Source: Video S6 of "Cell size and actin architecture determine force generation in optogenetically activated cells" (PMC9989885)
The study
The authors use light to recruit an activator of RhoA, a major regulator of contraction, in single fibroblasts on soft micropatterned gels, and measure the forces on the gel by traction force microscopy.

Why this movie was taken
It shows one opto-RhoA NIH 3T3 cell (CIBN-GFP-CAAX and optoGEF-RhoA) on the "hazard" (wheel) fibronectin pattern, three T-shaped branches within a disc outline, on polyacrylamide of about 4.5 kPa. "PA sequence" probably means successive whole-cell 460 nm pulses of increasing length (10 to 200 ms); pulse times are not marked. The image is a calculated map, not a fluorescence image: colours probably give traction stress magnitude (dark blue lowest; no colour key), and small white arrows probably local direction and size. The thin closed line is probably the cell or pattern outline. Printed clock 00:00:00 to 01:31:30, about 15 s per frame. Printed scale bar 10 µm, which makes the outline smaller than the stated 1000 µm² pattern.

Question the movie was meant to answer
Does the traction stress under the cell change over a series of light pulses, and if so where, when and by how much?

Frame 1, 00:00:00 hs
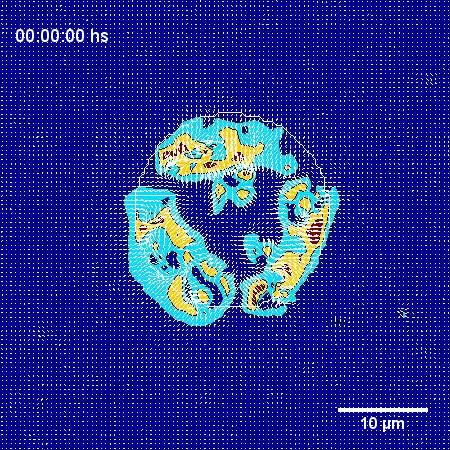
A single fibroblast is spread on a wheel-shaped fibronectin pattern and is already pulling on its soft gel before any visible response to light. In fibroblasts generally, RhoA-GTP acts through ROCK and formins: it raises myosin II activity and actin assembly, so stress fibres shorten against integrin adhesions, which pass the pull to the fibronectin. In this cell, blue light should make optoGEF-RhoA bind CIBN at the plasma membrane, where it loads endogenous RhoA with GTP. The pulses therefore test how far and how fast a brief rise in RhoA activity lifts traction above its resting level, and where.

At rest, the cell concentrates stress in three peripheral sectors, probably over the ends of the three T-shaped branches, while the centre stays mostly low. This is the layout expected when fibres anchored at the rim pull against one another, so that the inward forces balance. The load is uneven: the strongest patches sit within the upper sector and along the right flank, probably over the most loaded adhesion clusters, though adhesions are not imaged here. Stress spilling past the outline and the small isolated central patches may partly reflect limited resolution of the force reconstruction. This basal tension is the reference for later changes.

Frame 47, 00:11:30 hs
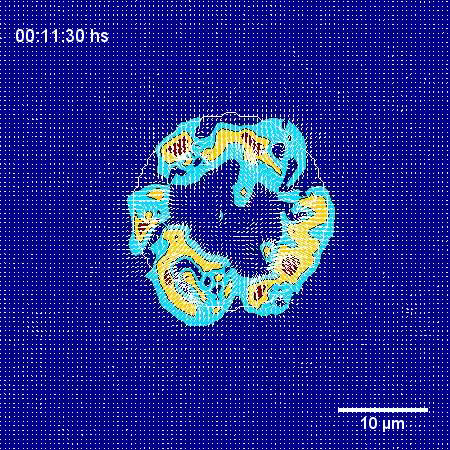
The fibroblast shifts load among rim sites for ten minutes, then responds at most weakly to its first light period. "LIGHT ON" shows from 10:00 to 11:00. By 10:15 the area above the lowest stress contour is about 10% larger than in the two minutes before, mainly in the upper and right sectors, while the left sector's area barely grows. The gain is gone by 11:30. This timing suits a brief RhoA pulse, since in epithelial cells optoGEF reaches the membrane in under 10 s [PMC5309899]. However, the loaded area only regains its level of the first minute, so a spontaneous change is not excluded. The comparison is fair because the outermost contour hardly moves when the colour scale switches.

Pull also moves locally. Around the light, the lower left sector gathers it into strong bands; by 11:30 the left side has split into a small flank patch and a stronger curved band below. On the right flank, high stress has spread along the rim with its peak lower down, while the upper sector's left peak persists almost throughout. Fibre and adhesion turnover probably contributes.

One earlier point softens: the weak stress running inward from the upper sector keeps recurring, so it may be real pull along a T-branch stem.

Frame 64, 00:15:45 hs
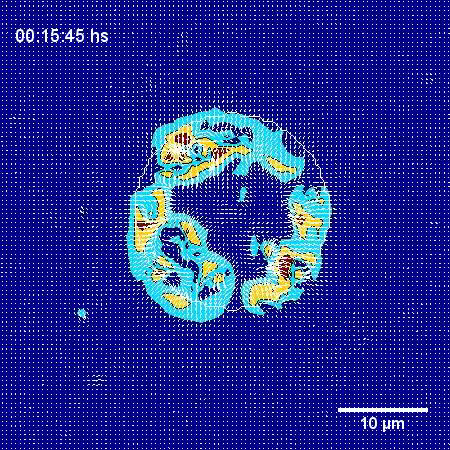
The fibroblast settles back after its first light period and goes on redistributing its pull among rim sites. Its loaded area falls about 15% from the 10:15 high to a low near 14:15, slightly below the level before the light. That is expected if optoGEF leaves the membrane and RhoA activity drops, but a change this small could be spontaneous. In the lower left sector, the strong bands break up by about 13:30, leaving small high-stress patches in a broad, moderate zone, while the neighbouring left flank gains a longer loaded strip. The upper sector keeps its left peak but loses its right one, and the high-stress band on the right flank later divides and thins.

Opposite changes in adjacent sites suggest that tension is passing between fibres and adhesions as some slip, disassemble or lose myosin pull, although reconstruction noise could also fragment a band.

The earlier split of the left sector was brief, as its two parts soon rejoin. The inward stress beneath the upper sector shrinks to an isolated spot, so any pull along that stem is weakening.

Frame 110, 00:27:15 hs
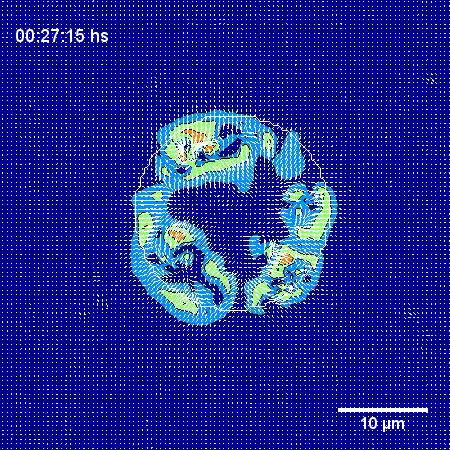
The fibroblast contracts within about 15 seconds of its second light label, the first clear RhoA-like response, and then relaxes over about five minutes. "LIGHT ON" shows from 20:15 to 21:15. Between 20:15 and 20:30 the loaded area jumps about 16%. Stress fills the right part of the upper sector and deepens beneath it, while the right flank's loaded zones join and push slightly past the outline. Half the gain is lost by 22:45 and all of it by about 25:15. In epithelial cells optoGEF is recruited in under 10 s and dissociates over about 5 min [PMC5309899], so fast loading and slower release fit RhoA and myosin activity following the recruited activator.

The response is uneven although the light probably covers the whole cell. The left sector's loaded area stays flat, and its flank briefly loses its strong zone from about 21:00. Probably the fibres and adhesions already present decide where added tension appears, or some left sites give way as others pull. A small upper-right patch at 19:45 precedes the label and is probably spontaneous. By 27:15 the upper-right zone is a separate weak patch and the right flank has thinned again.

The inward stress beneath the upper sector returns and persists, so my earlier reading that it was weakening was wrong; sustained pull along a T-branch stem is now more plausible.

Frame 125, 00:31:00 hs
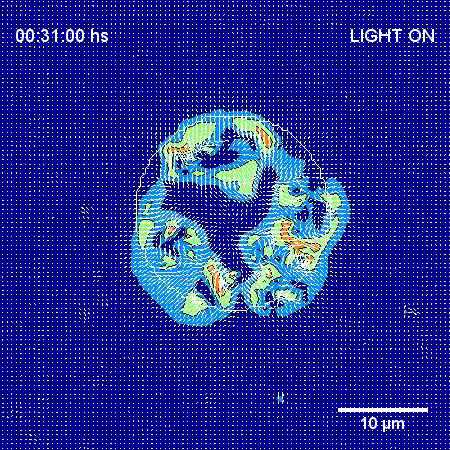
The fibroblast again raises its pull within about 15 seconds of light onset, now in all three sectors, as expected for a whole-cell rise in RhoA activity. "LIGHT ON" first shows at 30:30, when the pattern is still nearly unchanged; by 30:45 the loaded area is 15% larger and by 31:00 it is about 20% above its level in the two minutes before. The right sector gains most, about 40%, as its loaded area spreads inward and past the outline. The left sector, which did not expand at the second light, gains about 15%, with a strong peak at the inner edge of its lower part. The upper sector expands little but gains a right-hand peak and stronger inward stress.

This speed suits recruited optoGEF loading RhoA, with ROCK raising myosin pull on fibres and adhesions that already exist; there is little time to build new ones. Yet the lower left sector's upper peak weakens, so load also shifts between sites. Extra contour levels at 30:45 come partly from tiny intense spots that may be reconstruction errors, so the spread of the loaded area is safer evidence than peak stress.

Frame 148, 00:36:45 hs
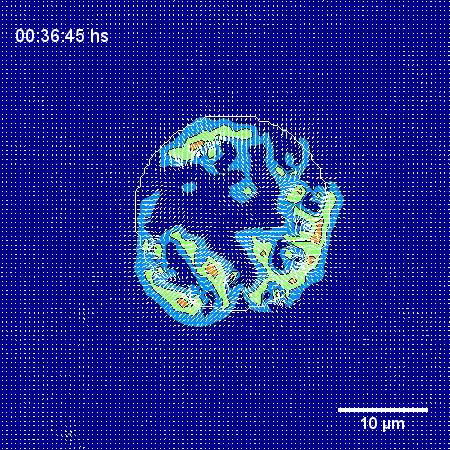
The fibroblast's pull peaks as the third light label ends and then retracts unevenly, as expected if optoGEF gradually leaves the membrane, RhoA is inactivated and myosin relaxes. The label last shows at 31:30, when the loaded area is about 23% above its level before the light; half that gain is gone by 34:00 and all of it by about 36:15. The upper sector leads: it loses its right-hand peak by 32:00, and its inward stress shrinks over several minutes to a small spot. By 36:45 the broad moderate stress has contracted into narrower bands, mainly along the rim, leaving more of the interior at low stress.

The right sector lags, keeping nearly all its loaded area until about 36:00 while it breaks into scattered peaks and then rejoins as a rim band, so adhesions there probably still hold tension. The inner edge of the lower left sector even intensifies until about 34:00–35:15 before easing. Its fibres may keep shortening, or take up load as others slacken, though the tiny intense spots beside it suggest partial reconstruction error.

This retreat supports a transient light response superimposed on ongoing load shifting.

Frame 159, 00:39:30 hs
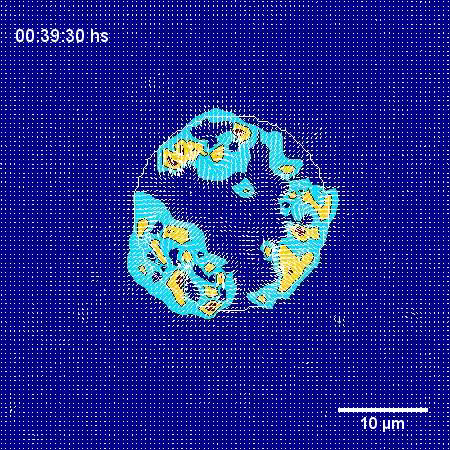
The fibroblast relaxes past its starting point, with no light label showing: its loaded area keeps falling to a low at 38:45, about 20% below the level before the third light, and has only begun to recover by 39:30. The upper and right sectors lose most, while the left sector regains area. RhoA or myosin activity may dip below its resting level after a contraction, or some adhesions and fibres may have been lost; in epithelial cells, repeated activation also slightly lowers resting traction [PMC5309899].

Unloading is not even. On the right flank, peaks strung along the rim gather by about 38:00 into one broad lower patch that persists, while the stress reaching inward from it withdraws by 39:00, so fewer adhesions there probably carry more of the pull. In the lower left sector, the rim and inner bands break into scattered small peaks within a nearly continuous moderate zone, which joins the widening left-flank strip. The upper sector's band shortens until about 38:00, then regains a right-hand peak and, at 39:30, spreads inward and slightly past the outline. The fragmentation may be partly reconstruction noise.

The isolated inner spot barely moves, which suggests a stable local pull or a fixed reconstruction artefact.

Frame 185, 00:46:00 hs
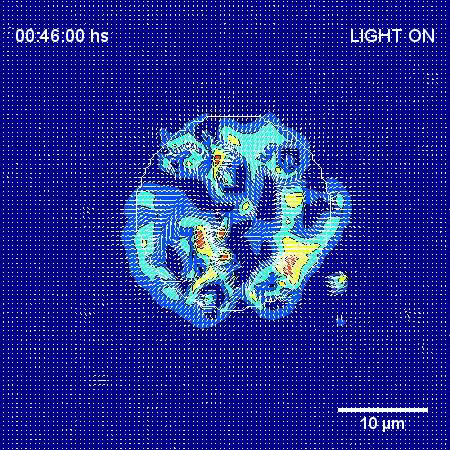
The fibroblast slowly reloads and then contracts strongly at its fourth light period. From 40:00 to 45:30 its loaded area recovers by about 15–20% without light: the upper sector joins its peaks into a rim band by 43:45 and later extends load rightward, so spontaneous pull rebuilds the resting state. "LIGHT ON" first shows at 45:45. Within 15 seconds the loaded area jumps about 35%, and the loaded share of the central zone rises from about a fifth to nearly two thirds. Stress also reaches past the left and right rims. The right and left sectors gain most, with a strong new peak in the lower right flank.

Recruited optoGEF probably raises RhoA and myosin activity, tensing fibres across the cell, so adhesions nearer the centre now carry load too. The lowest contour keeps its place when the colours change, so the wider loaded area is not a display effect, although the patch outside the cell is probably reconstruction error. The peak at the inner edge of the lower left sector is weak evidence for the light, because a strong band lay there already at 45:30.

The inner spot I called possibly fixed merged with the upper sector's inward stress by 42:45, making real pull along that stem more plausible.

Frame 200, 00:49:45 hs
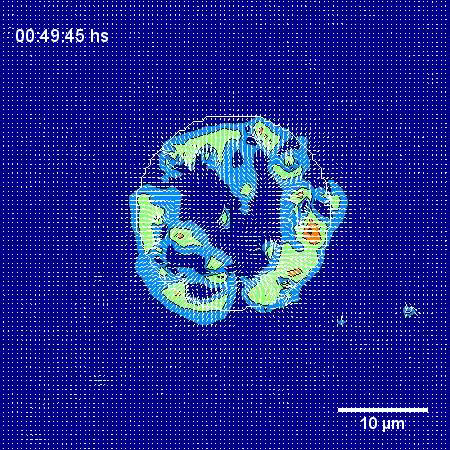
The fibroblast lets its inward-reaching pull fade after the fourth light period and returns load to the rim, as expected if optoGEF leaves the membrane, RhoA-GTP falls and myosin relaxes. "LIGHT ON" last shows at 46:45. The loaded area is still near its peak at 47:00, loses half its gain by 49:00, and by 49:45 is about 7% above its level before the light. Stress withdraws from the interior first and slightly from beyond the left rim. This decay over minutes fits the slow release of optoGEF from the membrane, about 5 min in epithelial cells [PMC5309899], so the end of the label need not mark the end of recruitment.

Relaxation is uneven. The lower right zone strengthens until about 47:00 and stays strong until about 49:00, then becomes a moderate rim band with a smaller peak higher on the right flank. Meanwhile the left flank and lower left rim gain continuous loaded strips, probably as rim fibres take up tension. Stress beneath the upper sector changes shape but persists, consistent with pull along a T-branch stem.

The inner lower left peak had largely collapsed by 46:30, with the light label still on, and flickers afterwards.

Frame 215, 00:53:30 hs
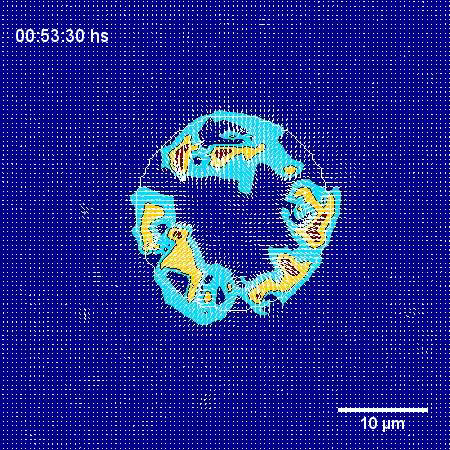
The fibroblast first completes its relaxation, then moves load inward in two sectors while the right side holds fairly steady. The loaded area is back to its level before the fourth light by 50:30 and about 8% below it by 53:30, consistent with falling RhoA and myosin activity. The small central patch has gone by 50:15, stress beyond the right rim has shrunk, and the centre becomes almost free of load. The lowest contour does not move when the colours switch at 51:00, so this barer interior is real.

In the upper sector, the rim band bends and splits after 51:30; by 53:30 its strongest pull lies deeper, behind a low-stress pocket at the rim. In the lower left sector, rim and inner bands join, separate, then by 53:00 give way to one mainly inner zone. Rim adhesions there probably slip or disassemble, leaving adhesions farther in to carry the tension, although closely spaced bands test the reconstruction's resolution. The right flank and lower right peaks persist, suggesting more stable anchorage.

With no light label showing, these later shifts look spontaneous. The lower left rim strip I described as taking up tension was short-lived, so the return of load to the rim did not last there.

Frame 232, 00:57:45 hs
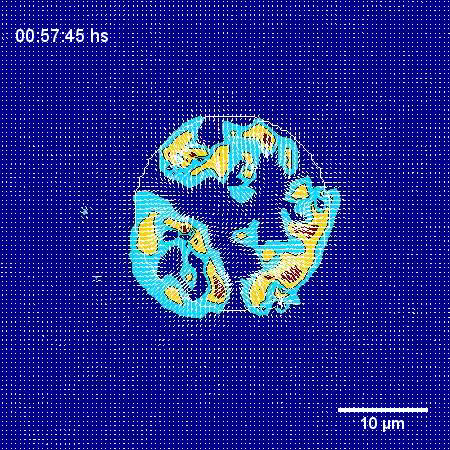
The fibroblast reverses its inward load shift in the upper sector, links its right-side pulling sites and slowly rebuilds its resting pull, with no light label showing. The loaded area grows about 10% over the interval, back to roughly its level before the fourth light, partly through a spur reaching inward from the lower right. This gradual gain takes minutes, unlike the jumps at light onset, so it looks like spontaneous recovery of myosin tension.

A small rim peak appears in the upper sector at 54:15 and becomes a strong band by 55:00 as the deeper peak weakens. The band then arcs rightward before breaking into patches by 57:45. This quick return makes my earlier idea of rim adhesions slipping or disassembling less likely; surviving adhesions probably lost and regained tension, or the reconstruction misplaced closely spaced forces.

In the lower left sector, the inner zone holds until 55:00, then splits into a loaded ring around low-stress pockets, with its strongest pull moving down the inner edge. Fibres there may be handing load to neighbours, though the pockets could be partly reconstruction error. The right flank and lower right peaks persist and join by 57:00, supporting stable anchorage.

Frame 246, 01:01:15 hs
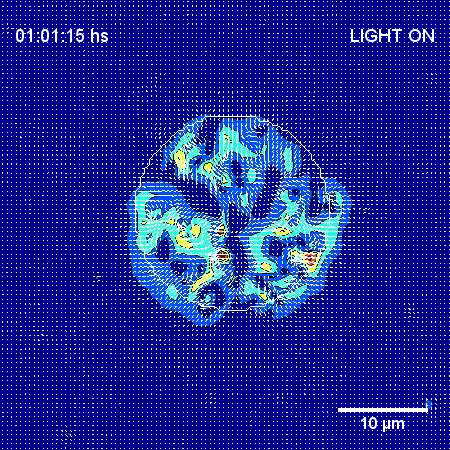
The fibroblast abruptly spreads its pull inward in all three sectors at its fifth light onset, again fitting a whole-cell RhoA response. "LIGHT ON" first shows at 01:01:00; between then and 01:01:15 the loaded area jumps 28%, stress reaches deep into the formerly quiet interior, and it extends farther past the left and right rims. The loaded share of the central zone rises from about a quarter to two thirds. Recruited optoGEF probably loads RhoA, and ROCK-driven myosin then tenses fibres across the cell. The map steps from three contour levels to five in those 15 seconds, so peak stress probably rises too, though five levels also appeared for one frame at 01:00:45.

Pull does not simply scale up. The left and right sectors expand by about a third and the upper sector by much less; the right flank's band breaks apart and the lower left sector's strong bottom zone disperses, so stable anchorage on the right lasted only until the light. Two tiny intense spots near the centre may be reconstruction errors.

Before the light, the right side held steady while the upper band divided and the lower left ring rearranged, so this jump exceeds the slower spontaneous shifting.

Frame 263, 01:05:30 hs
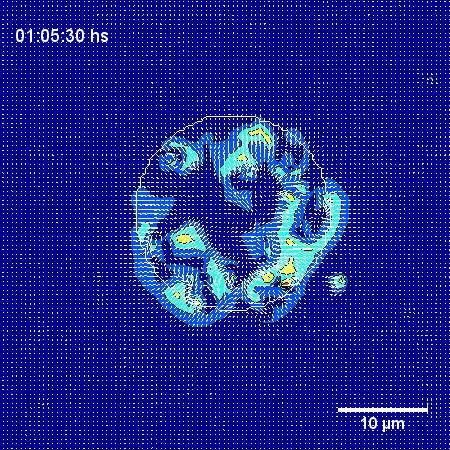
The fibroblast holds its raised pull for about three minutes after the fifth light onset and then relaxes unevenly. "LIGHT ON" last shows at 01:02:00, but the loaded area stays within a few percent of its peak until 01:04:00, loses half its gain by 01:04:45 and is almost back to its level before the light by 01:05:30. Because optoGEF takes minutes to leave the membrane in epithelial cells [PMC5309899], recruited activator, and not only lingering RhoA activity or myosin pull, probably sustains this plateau.

By 01:02:00 the lower left sector has gathered its pull into an intense inner band, which persists through 01:03:30. It breaks up by 01:04:00 and then shrinks to a small peak and a moderate strip by 01:05:30. The left flank also fades after 01:04:00, while the right side links its inner arc to the lower flank, peaks there around 01:04:45 and eases. The upper sector withdraws deep stress and regains a rim peak. Fibres probably hand tension on as others slacken, though the new isolated spot outside the cell is probably a reconstruction error.

The two central spots I suspected as errors adjoined the inner band, so they may include real pull.

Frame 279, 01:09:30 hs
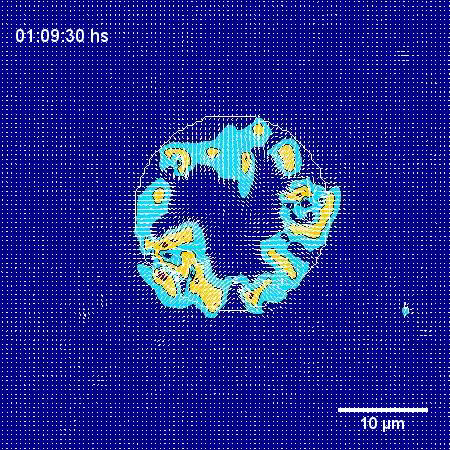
The fibroblast again relaxes past its starting point after the fifth light period, then reloads several rim sites unevenly, with no light label showing. Its loaded area falls to a low at 01:08:15, about 20% below the level before that light, and has barely recovered by 01:09:30. The right side's inner arc gives way by 01:07:30 to a loaded rim band; by 01:09:30 a gap separates this band from the lower right sites, and stress beyond that rim has shrunk by more than half. A similar undershoot followed the third light, so a strong contraction may be followed by reduced myosin pull or lost adhesions.

The left flank unloads until about 01:08:00 and then lengthens, while the lower right peak eases, strong stress spreads through the lower left sector's low-stress pocket and an upper-right patch strengthens. Linked fibres are probably passing tension on, with some spontaneous contraction possible.

The lower right peak intensified again at 01:06:15, so the easing I described was brief. Stress beneath the upper sector splits and rejoins, still consistent with pull along a stem. The spot outside the cell vanishes and another appears farther away, supporting reconstruction error.

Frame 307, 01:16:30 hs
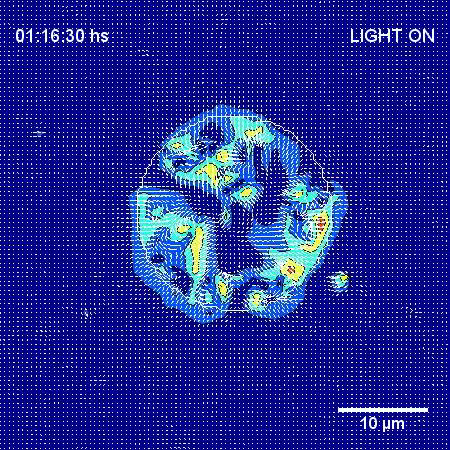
The fibroblast spreads its pull inward from all three sectors at its sixth light onset, again as expected if recruited optoGEF raises RhoA activity and myosin tension across the cell. "LIGHT ON" first shows at 01:16:15; by 01:16:30 the loaded area has jumped 34%, the loaded share of the central zone has risen from about a tenth to nearly half, and stress passes the upper, left, lower and right rims. The right sector expands most, by about 40%, and the other two by about a quarter.

Load also moves: the upper sector's left peak weakens and the lower left sector's bottom band breaks up, while strong pull appears at the right rim and in the lower right flank. The inner edge of the lower left sector is also strong, but it already carried high stress at 01:15:45, so it is not new. The spot outside the cell is probably reconstruction error.

Before the light, the loaded area grew only about 10% in nearly seven minutes and the interior stayed quiet, while the left flank joined the lower left sector, the upper-right patch joined the upper band and the lower right gained peaks, probably spontaneously. The filling of the lower left pocket I described was brief, as it reopened by 01:10:45.

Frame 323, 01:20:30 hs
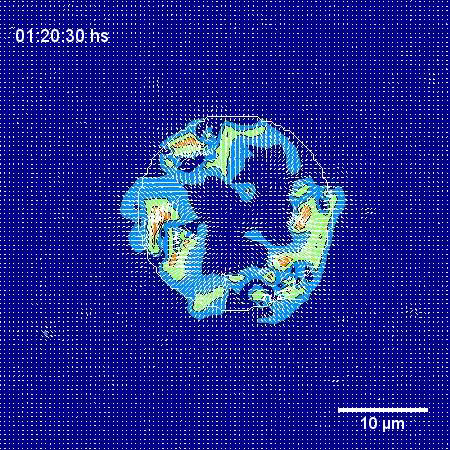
The fibroblast holds its broad pull briefly after the sixth light period, then relaxes from the inside out, as expected if optoGEF leaves the membrane and RhoA-driven myosin activity falls. "LIGHT ON" last shows at 01:17:15, yet the loaded area stays at its peak until 01:17:45 and the upper rim peak even strengthens. By 01:19:15 the loaded share of the centre has dropped from over half to about a third and the upper-right rim has lost nearly 40% of its loaded area, while total loaded area falls only about 9%. Half the gain is lost by about 01:20:15, so the rim outlasts the interior. Fibres ending near the rim, where adhesions are probably strongest, may keep tension longest.

Unloading is uneven. The right flank gathers a strong rim peak that lasts until 01:19:45, then moves inward. The lower left sector's inner peak fades while the left flank gains a strong zone from 01:19:45, probably as fibres there take up tension others release, or contract spontaneously. By 01:20:30 the upper sector's left peak is back and its deep stress has withdrawn.

The spot outside the cell vanishes, again suggesting reconstruction error.

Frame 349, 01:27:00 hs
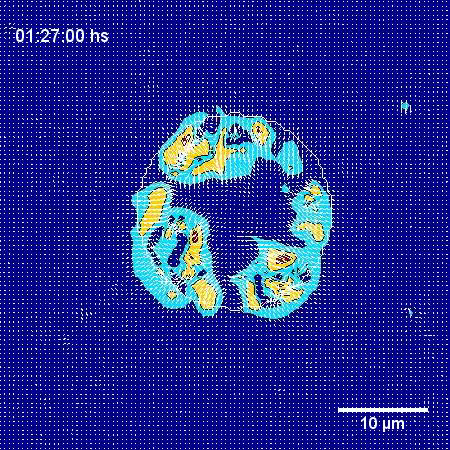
The fibroblast, with no light label showing, clears pull from its centre, relaxes past its starting point and then rebuilds a three-sector rim pattern with less load on the right flank. Its loaded area falls to a low at 01:82:30, about 16% below the level before the sixth light, and then grows by about a quarter to 01:27:00. Undershoot and slow recovery also followed earlier strong responses, so RhoA or myosin activity may dip before resting tension returns. The central spot shrinks by 01:22:45 and is gone at 01:23:45. The right flank holds a strong band until then, but only small peaks remain by 01:24:45, so load there drops even as the rest of the cell recovers.

The lower right sector stays strongly loaded and extends stress inward, while the lower left sector forms a ring around low-stress pockets with its strongest pull along the inner edge. That edge strengthens here without light, so loading there is not specific to the light response. The left flank weakens by 01:22:45, then rebuilds a long strip by 01:27:00. Linked fibres are probably passing tension between surviving adhesions, although reconstruction error could create some pockets.

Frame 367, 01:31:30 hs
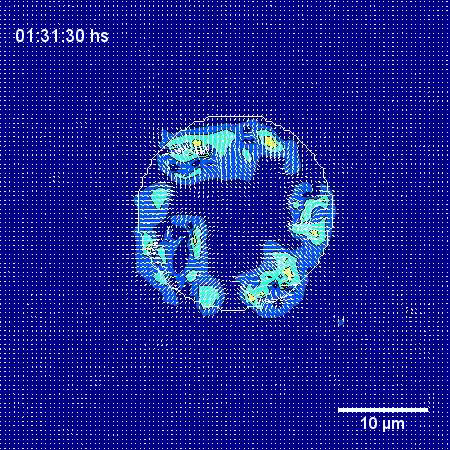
The fibroblast ends in a rim-anchored resting pattern, with its centre quiet and no light label showing, consistent with RhoA and myosin activity having settled. Its loaded area fluctuates around the level before the sixth light but is roughly a fifth smaller than in the first minutes of the movie, so resting pull has drifted down over the series, perhaps as adhesions or fibres are lost.

Load still moves locally: the right flank regains a strong rim zone by 01:27:45 and keeps it, while the left flank's long strip shrinks to a patch. The upper-right patch strengthens from 01:29:15 and joins the upper band by 01:30:45. Tension is probably passing between fibres through surviving adhesions. The lower left pocket fills and reopens within about 90 seconds, so it may be reconstruction noise, whereas that sector's inner edge and the lower right sector stay loaded. The apparent dimming at 01:31:30 is a colour-scale switch with little change in the loaded area, so it does not show relaxation. The right-flank unloading I described was short-lived.

Across the movie, all six light periods are followed by a wider loaded area, weakly at the first and within about 15 seconds at the other five, and by gradual retreat, supporting a reversible RhoA response.

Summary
The fibroblast pulls on its soft gel through fibronectin adhesions, with highest stress in peripheral sectors and a mostly quiet centre. Its resting pull is not static: load moves among rim sites within minutes. Six light labels appear, each lasting one minute, from 10:00, 20:15, 30:30, 45:45, 01:01:00 and 01:16:15. After the first, the loaded area widens only slightly. After each of the other five it jumps within about 15 seconds, spreading inward and past parts of the rim. This fits recruited optoGEF loading RhoA with GTP, and ROCK-driven myosin then tensing fibres attached to existing adhesions, although none of these molecules is imaged. In epithelial cells the same tool is recruited in under 10 s and released over about 5 min [PMC5309899], which matches fast loading and a return to the earlier level within about 5–6 minutes. After the stronger responses the loaded area dips below its earlier level before recovering. By 01:31:30 the centre is quiet and the rim holds uneven, shifting load, over a smaller area than at the start.

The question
Yes, traction stress changes with the light. Peak loaded area exceeds the two minutes before by about 10, 17, 23, 40, 29 and 38% for lights one to six. The outermost contour stays in place when the colours switch, so these areas can be compared. The first rise is hardly larger than spontaneous changes; the others clearly exceed them. "Where" is mainly the right sector and the formerly quiet interior; the left sector does not expand at the first two lights but does from the third on. Half the gain is lost 2.5–4 minutes after lights two to six begin. The growth is consistent with pulses of increasing length, with little further gain after the fourth, but lengths are not shown and resting area also falls, so a dose response is not proven. Absolute stress and total force cannot be read, because there is no colour key. In the companion disc movie, another cell's loaded area already rises about 30% at the first light, so this cell may be less responsive, but that is one cell each.

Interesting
1. Whole-cell light gives an uneven response. At 20:30 the right and upper sectors expand while the left does not, and at 01:01:15 the right flank's band breaks apart as interior stress appears. Existing fibres may decide where added tension appears, or some adhesions may slip. Confident of the pattern, unsure of the cause. Image actin, myosin and paxillin alongside traction, and repeat the reconstruction with different regularization.

2. Relaxation is not synchronous. After the third light the right sector keeps its loaded area until about 36:00 while the upper sector falls from 33:00; after the sixth, the interior clears before the rim. Local RhoA inactivation or fibre turnover may set separate decay times. Moderate confidence. Pair a RhoA-GTP sensor with local traction, averaged over many identical pulses.

3. The cell overshoots on the way down. Loaded area falls about 16–20% below its level before the third, fifth and sixth lights, then recovers over minutes, and resting area drifts down by about a fifth over the movie. Myosin activity may dip after contraction, or adhesions may be lost. Moderate confidence in the dip, low in the cause. Record unlit cells and cells lacking optoGEF on a fixed scale, and measure total strain energy.

